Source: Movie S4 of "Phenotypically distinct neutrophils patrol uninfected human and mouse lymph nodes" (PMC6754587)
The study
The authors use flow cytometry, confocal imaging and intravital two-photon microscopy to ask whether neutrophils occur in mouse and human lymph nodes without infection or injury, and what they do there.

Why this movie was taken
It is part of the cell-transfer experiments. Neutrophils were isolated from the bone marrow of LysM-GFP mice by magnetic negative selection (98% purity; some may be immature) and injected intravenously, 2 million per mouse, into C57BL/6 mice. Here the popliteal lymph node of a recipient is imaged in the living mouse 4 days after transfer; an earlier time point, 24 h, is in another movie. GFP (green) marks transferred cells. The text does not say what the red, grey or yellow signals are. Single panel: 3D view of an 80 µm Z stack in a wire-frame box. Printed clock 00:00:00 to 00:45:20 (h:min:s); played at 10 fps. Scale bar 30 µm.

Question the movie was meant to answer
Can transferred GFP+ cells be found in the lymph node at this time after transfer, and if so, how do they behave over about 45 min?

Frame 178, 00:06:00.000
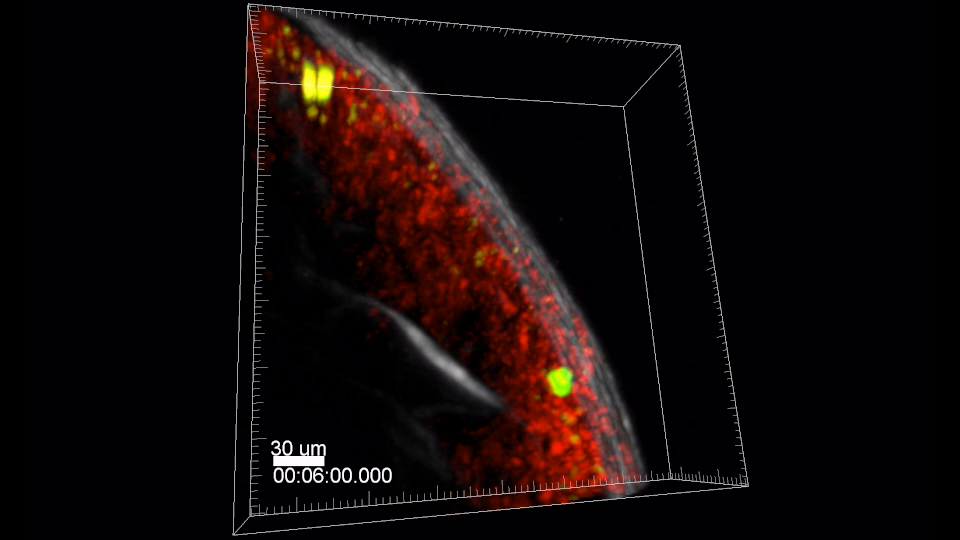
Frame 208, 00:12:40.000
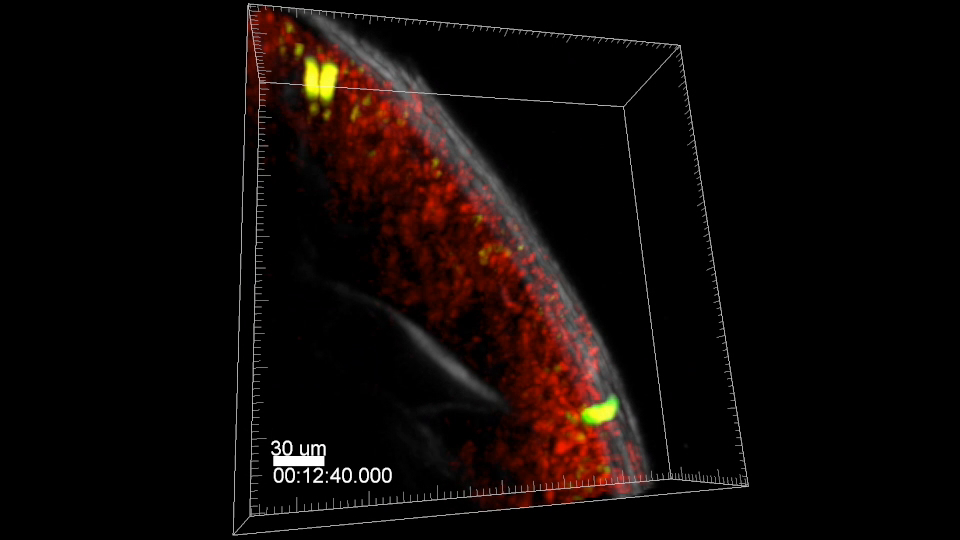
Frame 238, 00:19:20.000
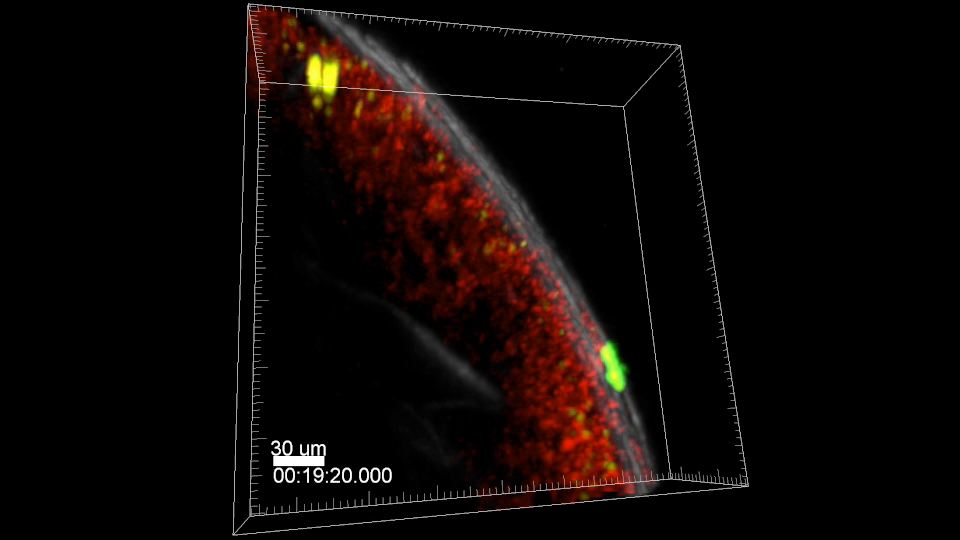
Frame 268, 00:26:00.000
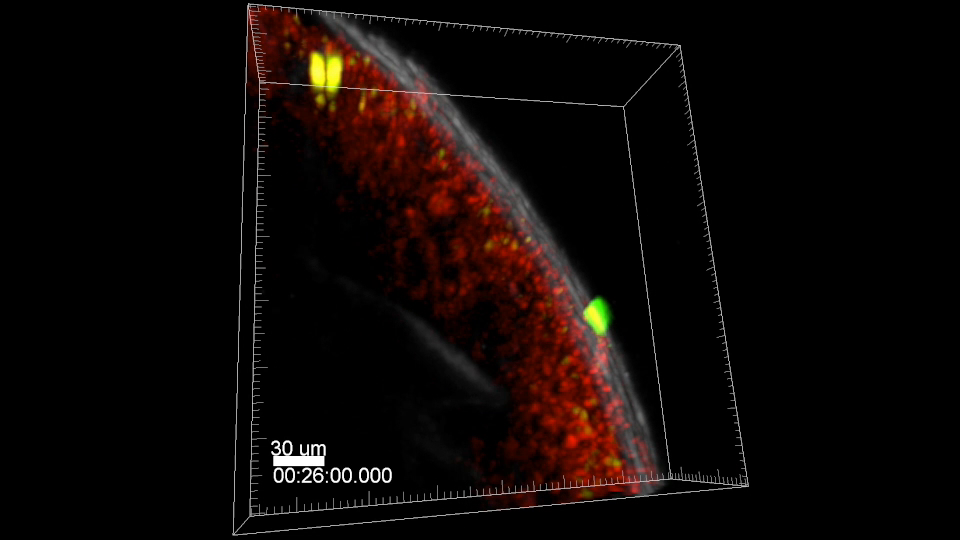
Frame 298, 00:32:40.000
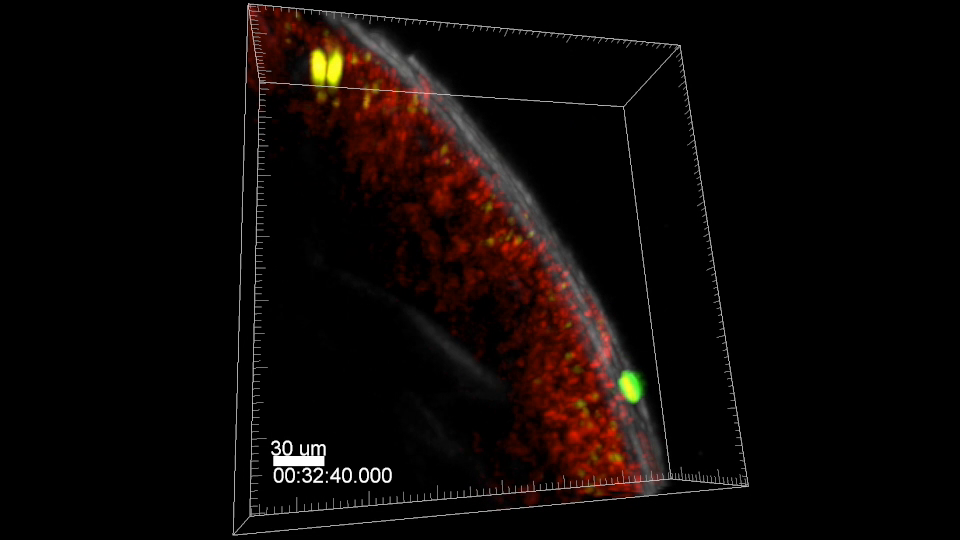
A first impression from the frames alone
Cell crosses from LYVE-1-rich tissue to the capsule and then bulges past its visible outer edge. Seen: the cell turns its long axis across the border (187-208), reaches the collagen, then runs along it. From about 248 to 288 much of its body projects beyond the capsule's apparent outer edge. Known: neutrophils can leave nodes through lymphatics and can move in sinuses. Inference: this may be a change of compartment, into the subcapsular sinus, a passage through capsular collagen, or a vessel on the capsule's outer face. Direct movement between parenchyma and capsule by a transferred cell four days after injection would be unusual. The alternative is that the cell lies above or below the capsule's curve and only overlaps it in projection.

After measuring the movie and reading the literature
Neutrophil moves to node capsule; exit not shown
In one lymph node movie, a single transferred neutrophil moves, as seen in projection, from lymphatic-marker-rich tissue to the collagen capsule and then along it, and only a thin rim of it, at most about 3 µm, reaches past the visible outer edge, so the movie does not show that it left the node.

What cannot be tested comes first: this file is a rendered projection in which collagen shows through the cell, so the compartment the cell occupies cannot be read, and optical sections are not available. Everything below concerns one cell in one movie.

The movie follows one bright transferred neutrophil in a popliteal node, with LYVE-1 in red and collagen in grey, one new stack per 40 s.

The first half of the finding is there in projection. The cell starts about 32 µm inside the visible outer collagen edge, lies across the border around frames 187-208, retreats once by about 8 µm, then closes to about 4 µm by 247-280 and moves along the collagen, first up and then back down. The outline drifts 5-8 µm while the cell gains about 27 µm relative to it, so drift alone does not explain the approach.

The second half is overstated. A rim of the cell passes the edge in 15 of 15 time points from 247 to 289, but by at most about 3 µm. The mean area outside is 7-20%, depending on the edge threshold, never above 26%, and the cell's mean position stays inside at every printed time point. With the brightest core the outside share is 0-3% in 8 frames. Blur is a likely cause, not a proven one: a stricter threshold shrinks any object, and at frame 268 9-13% still lies outside at intermediate cuts.

Two measurements speak against a simple sinus reading. During the bulge the cell lies beyond nearly all LYVE-1 signal, and it sits in the outermost quarter of the collagen band, where an object inside a closed shell should not normally project. Fading collagen could hide a deeper edge. I therefore put inner capsule or subcapsular sinus at 45%, outer or within capsule 25%, mere overlap 25%, a vessel 5%. All are inferences.

Of four other movies opened, only S3 at 24 h shows the capsule in profile. There, 55 detections in 54 of 182 decoded frames lie more than 12 px outside the tissue edge (images). These are not independent events: the frames include repeats, distinct cells were not counted, and no passage was established.

The paper uses S4 only to show motile cells at 4-5 days and places neutrophils at the sinus floor. The nearest published result tracks neutrophils between interfollicular areas and the subcapsular sinus after vaccination. What is left is one late, uninfected example; exit through the capsule is not shown.

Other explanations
1. Cell within or on the outer face of the capsule, about 25%. For: outermost quarter of the band, weak LYVE-1 there, overhang in 15 of 15 time points, and S3 cells in projection outside the tissue edge. Against: mean position never outside; cell never separates from collagen; no section shows a passage.
2. No compartment change, only overlap at another depth, about 25%. For: depth order is lost and the 80 µm stack is viewed obliquely. Against: a turn followed by about 29 min of movement along the border suggests contact, though this is inference.
3. Cell in a capsular blood or lymphatic vessel, about 5%. For: Qtracker signal around the capsule in S3. Against: slow, shape-changing movement with a reversal; no vessel label in S4.
4. Drift alone makes the approach: rejected, 5-8 µm against 27 µm relative to the moving edge. Drift or SHG fading contributing to the overhang: not excluded.

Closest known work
Nearest: PMC6881817 (opened, passages): popliteal node intravital imaging after influenza vaccination, cells tracked between regions including interfollicular area and subcapsular sinus, collagen capsule marked, swarms in the sinus. Same: neutrophil movement toward the sinus and capsule. Differs: vaccinated, hours not days.
PMC6754587 (source, opened): sinus-floor neutrophils and motile cells at 4-5 d; no tissue-to-capsule trip described.
PMC8231499 (opened, only the abstract passage returned): lymph-injected neutrophils stay in subcapsular and medullary sinuses; dendritic cells support entry to parenchyma through the subcapsular sinus. Same border, opposite direction.
PMC4401519 (opened, passages): neutrophils in interfollicular zone, medulla and subcapsular sinus after immunisation.
PMC8393351 (review, opened, passages): S1P-receptor-dependent homeostatic egress by efferent lymphatics.
Left as new: only that one transferred cell at day 4 in an uninfected node approached and followed the capsule. I found no paper on neutrophils crossing capsular collagen in the searches run; this is limited to title and abstract matching.

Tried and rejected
Occlusion as a depth cue: collagen is visible through the cell, so depth order cannot be read. Drift as cause of the approach: too small. First tracker jumped to the static yellow pair at many time points; distances were remeasured with that area excluded, but axis angles were not. Red core inside the cell as a compartment cue: not used; GFP bleed or saturation could explain it. S3 linking: two tracks straddled the edge; one stays within a few px of it and one (277-317) has jumps suggestive of identity swaps, so no crossing is claimed. The S3 edge was a red-channel tissue edge, not a collagen edge, and faint grey fibres lie beyond the coloured band. Capsule-crossing searches gave mainly tumour extranodal extension and other unrelated or already-listed papers.

